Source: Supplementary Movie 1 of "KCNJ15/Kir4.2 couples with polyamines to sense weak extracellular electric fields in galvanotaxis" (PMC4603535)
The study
The authors use siRNA knockdown of ion channels, pumps and transporters in human cells to look for molecules involved in galvanotaxis, which is directed cell migration in a weak direct-current electric field (EF).

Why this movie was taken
It compares cells given a control oligo (left panel, "Control") with cells given siRNA against KCNJ15, the gene for the inwardly rectifying potassium channel Kir4.2 (right panel, "KCNJ15"). The cells are hTCEpi, a telomerase-immortalized human corneal epithelial line, seeded in a coated galvanotaxis chamber 48 h after transfection. The images are greyscale transmitted light (they look like phase contrast), with no fluorescent marker. The arrow above the panels shows the 200 mV/mm field, from + (anode, left) to - (cathode, right). There are 13 frames and no printed clock; the methods give 30 min of recording for galvanotaxis experiments, but the interval for this movie is not stated. White scale bar 100 µm.

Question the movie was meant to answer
How do control and KCNJ15 siRNA cells move in the electric field, in direction and in speed?

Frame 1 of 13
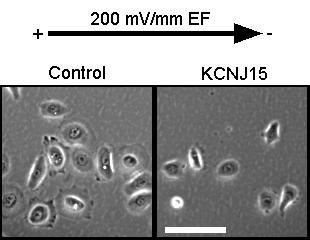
These are corneal epithelial cells, which crawl by pushing out thin, actin-driven lamellipodia, gripping the coated surface and pulling the cell body along. In the living cornea, a wound short-circuits the epithelium's own ion transport and creates a field with its cathode at the wound; in other work, corneal epithelial cells migrate toward the cathode, which would guide them to close the gap. Kir4.2 passes K+ and helps set membrane potential, and its pore can be blocked by intracellular polyamines, so it could plausibly help a cell sense the field. The experiment asks whether losing it affects steering, crawling or both.

At the start, neither population shows a shared cathode-facing front. Several control cells are well spread, with a thin lamella surrounding a thicker nuclear region, and their dark edge patches, probably ruffles or folds, lie on various sides, including toward the anode. The KCNJ15 siRNA cells are sparser and mostly smaller, with little visible lamella; one very bright, round cell is poorly attached, dying or perhaps in mitosis. The smaller spread area could reflect knockdown, but also seeding density or the choice of field. A single frame reveals neither speed nor direction, and phase contrast cannot confirm loss of Kir4.2.

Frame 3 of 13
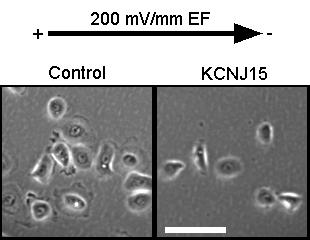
Control cells are remodelling their edges and beginning to shift, with an early lean toward the cathode. The two neighbouring cells on the anode side of the cluster advance roughly 10 µm that way, and the uppermost cell pulls in its drawn-out ends and rounds up with only a slight shift. The lowest cell loses its dark patches on the cathode side and raises a fresh one on the anode side, so its ruffling is still moving around the edge rather than settling toward the cathode. Several others barely move.

The KCNJ15 siRNA cells are also motile, so reduced Kir4.2 has not simply frozen their crawling machinery, but their directions disagree. The uppermost cell slips about 12 µm toward the anode, the slender cell drifts toward the cathode, the central cell spreads in place, and the tailed cell reorients, its broad side now facing the cathode. The bright round cell disappears within one frame, favouring loose attachment over mitosis. With so few cells and steps, the difference in steering is only suggestive.

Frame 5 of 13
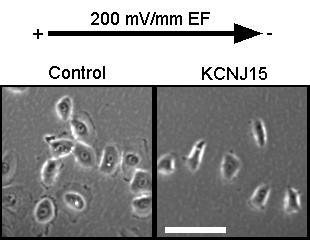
Control cells are now turning the field into polarity: broad lamellae extend toward the cathode and the anode-side edges retract. The second cell from the top shows this best, its even skirt becoming a cathode-facing lamella with a taut, bright rear. Most control bodies advance cathodeward, several by about 8–13 µm, and the lowest cell loses its anode-side dark patch. Polarization is uneven, as one well-spread cell barely moves. In other work, an applied field polarizes PI3K activation within the cell (PMC6036678), which could feed actin assembly at the cathode-facing side; that could be happening here, but it is unlabelled.

The KCNJ15 siRNA cells still crawl, with many displacements of similar size, but do not share this bias. Four of six slip about 7–10 µm toward the anode, including the slender cell, which reverses its earlier drift. The central cell draws in along the field and stretches across it, almost in place, and the lower pair separate. This points to lost steering rather than lost motility, although a weak anodal bias or chance remains possible with six cells.

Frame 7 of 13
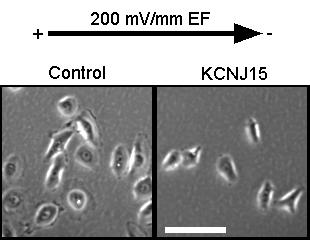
Control cells are strengthening their cathode-directed crawl, and several now lie with their long axis across the field, a shape that gives a broad front facing the cathode. Many other cell types also align this way in electric fields (PMC12193095). The second cell from the top advances about 10 µm behind a cathode-facing lamella, while the neighbouring pair on the cathode side move about 11–16 µm. The leader of that pair draws its rear into a bright, taut edge, probably through actomyosin contraction and adhesion release. The response remains uneven: the cluster cell with the anode-side dark tail swings across the field with little net gain, and its central neighbour hardly advances.

The KCNJ15 siRNA cells keep crawling in conflicting directions. The uppermost slips another 11 µm or so toward the anode, its taut edge on the cathode side, so it has now held a wrong-way course since the start. The slender and central cells slip about 5 µm the same way, but the anode-most cell and one of the lower pair move about 7–10 µm toward the cathode. The anode-most and slender cells therefore meet, while the last cell extends three arms with little net travel. This weakens the earlier possibility of an anodal bias and favours lost steering, since at least one cell can persist without being guided.

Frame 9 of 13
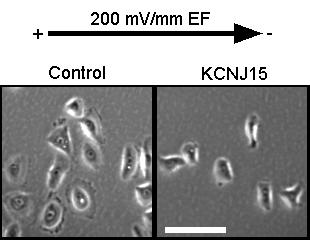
Control cells now sustain a shared drive toward the cathode, and slower cells have joined in. The central cluster cell, which previously lagged, advances about 8 µm, as do the two anode-most cells; the lowest gains about 5 µm. The uppermost gains roughly 12 µm, and the leading pair about 15–17 µm while staying stretched across the field. The round cell in the lower middle, which has carried a ruffling skirt on all sides, now holds it mainly on its cathode-facing side as its body moves about 6 µm, so its polarity and its travel appear together. The two cells on the anode side of the cluster still make little headway, one spreading into a triangle.

The KCNJ15 siRNA cells keep remodelling but travel less than before, and no direction is shared. The cell nearest the cathode collapses its arms into a spindle, then re-extends three; the anode-most cell stretches toward the anode, and the central cell slips about 6 µm that way. The slender cell opens a small fan-shaped lamella at one end and edges about 5 µm sideways, across the field, so a front is forming but the field does not seem to place it. Their steps are now shorter than the controls', so some slowing may accompany lost steering.

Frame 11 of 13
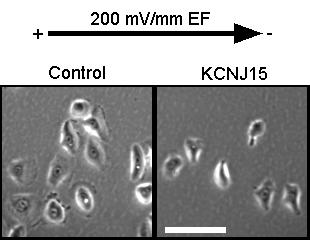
Control cells are still repolarizing toward the cathode, and a former laggard has now joined. The triangular cell on the anode side of the cluster collapses its anode-side corner first, narrows across the field, then broadens a cathode-facing lamella, and its nucleus advances about 15 µm. Rear release, probably by actomyosin contraction and adhesion loss, comes with the advance and may have permitted it. The remaining leader bows into a crescent and gains about 15 µm; most others gain only 2–8 µm, so speed varies more than direction.

Two KCNJ15 siRNA cells now crawl at right angles to the field, in opposite directions. The slender cell holds its fan-shaped lamella at one end and a tapering, taut rear at the other and moves about 6 µm that way; the central cell narrows and slips about 6 µm the other way. The anode-most cell withdraws its anodal extension and rounds up nearly in place, and the lower pair re-form corners with little travel. The uppermost rounds up at one end and shifts about 6 µm cathodeward, trailing a tail and reversing its earlier drift. A knockdown cell can therefore build a front and keep it for several frames; what seems to be lost is the field's say in where that front forms. Contraction is clearly intact.

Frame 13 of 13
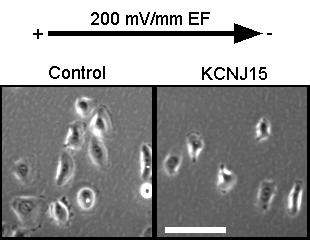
Control cells keep coupling rear retraction to cathode-facing protrusion, so nearly all are still advancing at the end. The lower cell on the anode side of the cluster, which moved early and then stalled, sets off again: its anode-side edge tightens into a bright arc, a crescent lamella opens toward the cathode and its body gains about 13 µm. The leader gains about 16 µm. The ruffling cell near the bottom gains about 8–10 µm, with its ruffles now mainly cathode-facing. Not all cells crawl: the one below the leader rounds into a bright sphere, either detaching or entering mitosis.

The KCNJ15 siRNA cells show a weak late cathodal drift: the uppermost retracts its tail and gains about 12 µm and the central cell fans out and gains about 6 µm, but the others move 5 µm or less along the field. Residual Kir4.2 could leave a weak response, or this is chance. The slender and central cells still move about as far sideways, in opposite directions, the slender one behind the same fan-shaped lamella. Overall, knockdown cells protrude, contract and crawl, but their turns and sideways paths leave little net movement along the field.

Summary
Corneal epithelial cells crawl by coupling lamellipodial protrusion at the front to contraction and release at the rear, and control cells use the field to set which side is front. No interval is printed; if the movie spans the 30 min in the methods, frames are about 2.5 min apart. At frame 1 control cells have no common front. By frame 5 (about 10 min) several open lamellae toward the cathode and retract anode-side edges, and by frame 7 (about 15 min) several lie across the field. Laggards join through frames 9–13 (about 20–30 min). Control cells that stay in view end about 20–72 µm nearer the cathode.

KCNJ15 siRNA cells protrude, contract and crawl throughout, and some even hold a front for several frames, but not toward the cathode. The uppermost drifts about 33 µm toward the anode by frame 7, then regains roughly half; from about frame 7 the slender and central cells crawl across the field in opposite directions. All six finish within about 16 µm of their starting positions along the field axis. Kir4.2 therefore seems to be needed for the field to choose where the front forms; how it does so is not visible here. In a model from other work, the field shifts charged polyamines that block Kir4.2, changing K+ flow on one side of the cell (PMC6036678).

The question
The movie answers direction fairly clearly. Every control cell that can be followed from frame 1 to 13 ends closer to the cathode, whereas knockdown cells range from about 16 µm anodeward to 11 µm cathodeward, with most near zero. Frames 5 and 7 show the knockdown cells disagreeing in direction; frames 11 and 13 show the contrast in final position.

Speed differs much less than net travel. Summed over every second frame, nine control cells cover about 47 µm on average (26–78) and six knockdown cells about 40 µm (32–54), with overlapping ranges, but the net shift is 77–97% of the path in controls and only 25–52% after knockdown. Knockdown steps match the controls' until frame 7 and are shorter afterwards, as most controls speed up. A review of the published data also reports lost directedness with unchanged speed (PMC12058739). Six cells, one field and no no-field control limit both conclusions.

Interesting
1. Knockdown cells may still align across the field. The anode-most and central cells start roughly lengthwise along it, yet by frame 13 nearly all six stand roughly across it. Companion movies suggest the same: cells treated with barium, a K+ channel blocker, or with polyamine-depleting DENSPM become long and upright. Sensing the field's axis might then be separable from sensing its direction. Confidence is moderate, since some knockdown cells began upright and the anode-most one lies lengthwise again near frame 9. Test: measure orientation in many cells with and without the field, and after rotating it.

2. Control cells respond at different times. The uppermost and the lower anode-side cluster cell move by frame 3, the following cell of the leading pair from about frame 5 and the round lower-middle cell from about frame 7. The lower cluster cell then stalls beside its neighbour and sets off again only by frame 13, as its anode-side edge tightens. Rear adhesion or neighbour contact may limit the start. Confidence is moderate for the sequence, low for the cause. Test: image paxillin and myosin II, inhibit myosin, and compare isolated with touching cells.

3. Knockdown cells look smaller, with little lamella, from frame 1 onward. Kir4.2 loss might reduce spreading or cell volume, but density or field choice could explain it. Confidence is low. Test: measure area and volume at matched density, with a second siRNA and rescue.

